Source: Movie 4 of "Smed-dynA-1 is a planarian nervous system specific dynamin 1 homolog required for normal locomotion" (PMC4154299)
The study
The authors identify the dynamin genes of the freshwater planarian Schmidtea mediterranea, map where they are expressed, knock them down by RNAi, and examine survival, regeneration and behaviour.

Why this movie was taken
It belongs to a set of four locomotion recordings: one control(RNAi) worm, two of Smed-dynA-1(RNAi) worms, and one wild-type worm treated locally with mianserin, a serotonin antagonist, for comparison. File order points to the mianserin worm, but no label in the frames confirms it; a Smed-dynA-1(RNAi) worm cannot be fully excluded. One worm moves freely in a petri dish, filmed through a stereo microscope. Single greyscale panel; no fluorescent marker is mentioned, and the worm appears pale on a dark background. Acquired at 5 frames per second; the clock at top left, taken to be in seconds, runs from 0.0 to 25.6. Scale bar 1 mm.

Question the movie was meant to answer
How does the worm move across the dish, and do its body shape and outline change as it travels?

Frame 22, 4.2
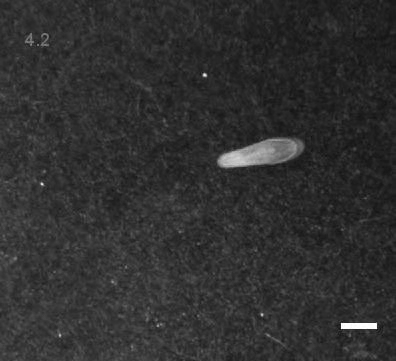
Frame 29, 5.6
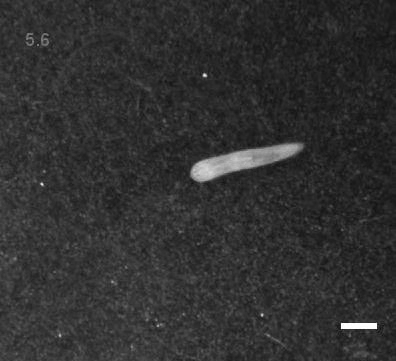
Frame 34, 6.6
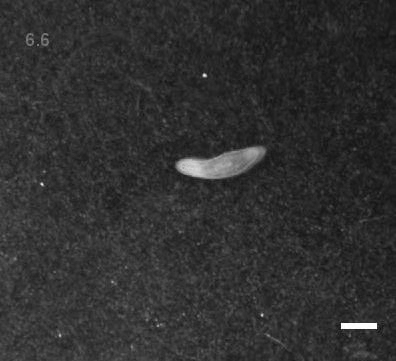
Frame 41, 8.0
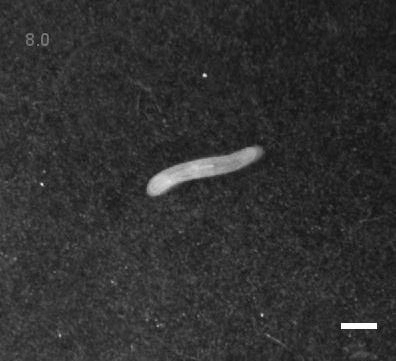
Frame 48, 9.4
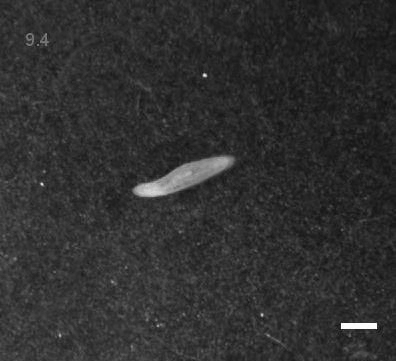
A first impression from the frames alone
The inching gait falls between published peristalsis and scrunching. Seen: the worm repeatedly lengthens over a held tail, plants its head and draws the tail up. Per the notes, early pulls come every 2.6 s, projected length changes by about 25–35%, and elongation takes about 55% of a full cycle. Established knowledge cited in the notes: ciliary-failure peristalsis in this species is slower, smaller in amplitude and symmetric in phase, while scrunching is faster, larger and elongation-biased. Inference: this worm's frequency is near scrunching and its other values are intermediate. It could be a weakened escape gait, fast peristalsis, or switching between the two. Inching alone therefore should not be read as proof that ciliary drive failed.

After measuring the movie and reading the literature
Drug-treated flatworm's inching resists simple gait labels
One flatworm given a serotonin blocker crawls like an inchworm about once every 2.7 seconds, and its few measurable strokes fit both the species' published pain-escape crawl and the crawl seen when its cilia fail, so movement alone cannot say which it is.

What is missing comes first. Telling the planarian's two muscular gaits apart needs imaging of the ventral cilia and at least four consecutive straight strokes. This movie offers no ciliary view and three such strokes from one worm.

Planarians normally glide on cilia. When cilia fail they may crawl by peristalsis; when hurt they scrunch, an escape gait that does not depend on cilia. The first reader placed this mianserin-treated worm between the two.

The movement is real. In 4 of 4 measured extensions the head advances 0.8-1.2 mm over a nearly still tail, and in 3 of 3 contractions the tail is drawn up 0.8-1.3 mm to a held head. Three straight strokes run at 0.376 per second at every threshold. The control worm shows none of this in 8.6 s. The rhythm is not continuous: the worm spends 15-20 s in one slow extension with turning, and over all six cycles the mean frequency is 0.331.

The interpretation is only partly supported. The three strokes lie within two standard deviations of amputation-induced scrunching on all four parameters, and per stroke within 1.7 of pooled peristalsis. Frequency is high for peristalsis, but using all six cycles it is 1.0 SD from peristalsis and 0.8 SD from scrunching. Amplitude looks intermediate only per stroke (0.26-0.30, low for scrunching); as a run range it is 0.34-0.38, near scrunching under H2O2 (0.39). Elongation fraction, 0.56-0.61, cannot be resolved from 0.50 at five frames per second. So the worm lies where two broad published distributions overlap. That is not evidence for an intermediate gait. I lean slightly to weak scrunching (40%) over peristalsis (38%), which is close to a tie.

A width bulge passing from head to tail might have decided it. It was seen in 5 of 5 chosen strokes, but a blind test ordered it correctly in only 4 of 7, and in 1 of 4 for the dynA-1(RNAi) worm of Movie 3. The bulge also slides backward instead of staying fixed on the dish. It supports neither gait firmly, and I do not claim a pattern shared by the two worms. Movie 3 does inch, at half the amplitude, less regularly.

The source paper shows this worm and plots its perimeter cycle in Fig. 6; the supplement's still identifies the movie. It takes the resemblance as suggesting a role in serotonin recycling and cilia function. The nearest paper opened, PMC6894859, already says the two gaits are hard to tell by eye and uses ciliary imaging to decide a drug case. The caution that inching alone does not prove ciliary failure is sound, but it follows from that work. What is new is a set of numbers for one worm.

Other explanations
1. Peristalsis after loss of ciliary drive (about 38%). Seen for: pooled reference is broad (0.26±0.07 per s, 0.23±0.19, 0.50±0.07) and the worm is within 1.7 SD per stroke; no gliding remains in the elongations. A width bulge moved head to tail in 5 of 5 hand-chosen strokes. Against: the blind per-stroke test found head-mid-tail order in only 4 of 7 length minima (some misses may be neighbouring waves caught in the fixed window). The bulge slid backward 0.75-1.4 mm, whereas a review calls it immobile on the substrate. Three straight strokes are fast for it.
2. Mixture or switching (about 17%). For: stroke amplitude varies 0.21-0.35 and rhythm breaks at 15-20 s. Against: the break coincides with turning, and the three straight strokes share one period.
3. A distinct intermediate gait (about 5%). Nothing measured lies outside both published ranges.
4. Artefact (under 1%). Stable to threshold and length measure; absent in the control.

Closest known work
Nearest: PMC6894859 (opened). It tabulates the same four parameters in the same species, says scrunching and peristalsis are hard to tell by eye and that scrunching is cilia-independent, and assigns drug-induced oscillation (anandamide) to peristalsis by kinetics plus ciliary imaging. Left as new: only these numbers for one mianserin worm, and that they do not settle its gait.
PMC9362985 (opened): review of scrunching and peristalsis; no mianserin case in the passages returned.
PMC4154299 (source, opened): shows and plots the gait without classifying it.
PMC11094297 (opened): no match for peristalsis, serotonin or mianserin.
PMC3756919 and PMC2947478 were not available. The original scrunching paper and Currie and Pearson 2013 did not turn up in searches, so an earlier mianserin classification cannot be excluded.

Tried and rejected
A shared head-to-tail wave and rhythm in the mianserin and dynA-1 worms was considered and dropped: in Movie 3 order held in only 1 of 4 strokes, lags were incoherent at 2-11 s, and the whole-movie rhythm was 0.275 per s; the matching 0.395 peaks come from short windows with wide half-power bands. In the mianserin worm the wave held in 4 of 7, so it is suggestive only. First trace lost the worm in two frames and jumped objects in other movies; replaced by seeded tracking. The first script failed. Bulge tracking in Movie 3 jumps between maxima. The 15.0-21.6 s cycle is left out of the regular-stroke numbers but kept in the all-cycle numbers.

